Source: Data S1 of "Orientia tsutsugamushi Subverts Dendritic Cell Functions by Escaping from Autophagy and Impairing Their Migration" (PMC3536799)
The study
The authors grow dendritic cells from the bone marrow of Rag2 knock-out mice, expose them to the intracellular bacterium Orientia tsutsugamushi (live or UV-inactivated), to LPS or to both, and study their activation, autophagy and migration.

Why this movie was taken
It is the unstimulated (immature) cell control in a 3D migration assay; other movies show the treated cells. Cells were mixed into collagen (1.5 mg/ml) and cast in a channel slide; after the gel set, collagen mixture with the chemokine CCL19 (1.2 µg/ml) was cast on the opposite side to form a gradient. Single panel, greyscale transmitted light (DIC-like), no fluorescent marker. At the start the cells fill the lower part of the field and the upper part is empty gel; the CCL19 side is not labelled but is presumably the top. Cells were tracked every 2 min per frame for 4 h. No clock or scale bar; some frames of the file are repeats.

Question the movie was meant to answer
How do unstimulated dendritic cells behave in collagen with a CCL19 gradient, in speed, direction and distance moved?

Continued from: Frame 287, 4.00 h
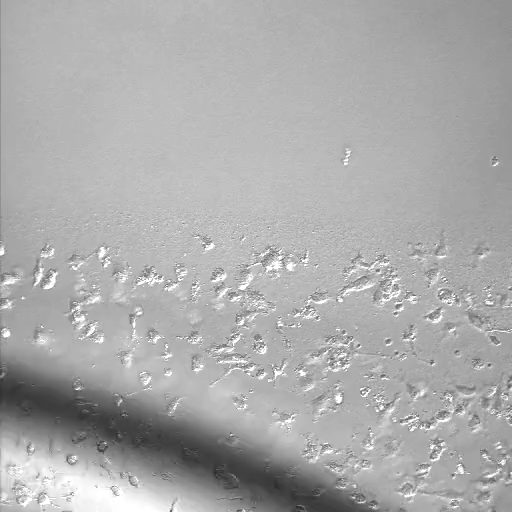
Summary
Immature dendritic cells sample their surroundings by extending actin-rich processes and contracting with myosin. In other work, immature cells alternate fast and slow phases like intermittent searchers (PMC4491822), and maturation raises CCR7, which lets them follow CCL19. Here, many unstimulated cells changed from rounded to stretched or spiky shapes during the first hour, while some round cells stayed put. Processes often failed to become travel: a front cell's long probe, out by 0.17 h, was gone by 0.50 h. Bodies did sometimes move, but headings were mixed: out and back at the front before 0.45 h, away from the presumed CCL19 side by 0.81 h, toward it by 1.03 h, and sideways along the front by 2.11 h. Two cells entered the empty gel by 1.61 h, and both had given ground again by 2.11 h. Later, a runner advanced strongly from 2.20 to 2.69 h and then mostly wandered. The small cell at right, apparently one of the first two entrants, went out again from about 2.3 h and advanced in alternating forward and sideways steps. Both ended well ahead of the population, whose edge barely moved in 4 h. A dark optical band hid deeper cells after 3.89 h.

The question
The movie answers this partly. Unstimulated dendritic cells are motile but mostly move in short, intermittent steps without a shared direction, typically gaining at most a cell diameter or two. The population edge lies at almost the same level at 0.00 h and 3.87 h; 2.11 h shows a sideways traveller that followed no forward gradient. By 4.00 h two exceptional cells lie about five typical diameters ahead of the front (three to five at 3.19 h). The runner covered about four diameters forward in its first half hour, then almost none over a path of roughly nine. The small right-hand cell gained about five forward and five sideways over a path of roughly seventeen from 1.03 h. They could be CCR7-bearing or random walkers beside empty space. Speed in µm/min is unavailable without a scale bar, and only these few cells were tracked. The gradient is unseen, but in the paper's LPS movie many cells cross into the empty gel on the same side within about an hour, by several diameters. That supports the presumed CCL19 side and suggests that such gels permit entry, although the gradient in this particular gel is untested.

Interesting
1. The two cells farthest ahead are small. They could be spontaneously matured dendritic cells or other myeloid cells from the marrow culture. However, in 2D work immature marrow-derived cells also switch often between diffusive and persistent modes (PMC10110959), so a burst of straight travel need not mean maturation. Confidence is high that they lead, low about identity. Live CD11c, MHC II and CCR7 labelling, with and without CCL19, would test this.

2. Textured gel lies just ahead of the front, and some cells slide along its edge (2.11, 3.76 h). A gel interface or aligned collagen may steer or hinder them, so poor advance need not mean only weak CCR7. Confidence is low: the texture could be optical, some cells cross here, and many LPS-treated cells cross a similar band. Collagen reflection imaging and seamless gels would help.

3. A few very small, smooth round bodies at right keep their positions through at least 3.8 h while neighbours remodel. They argue against local gel drift (confidence high) and may be dying cells, fragments or quiescent cells (confidence low). Annexin V, a viability dye and a nuclear stain would distinguish these.

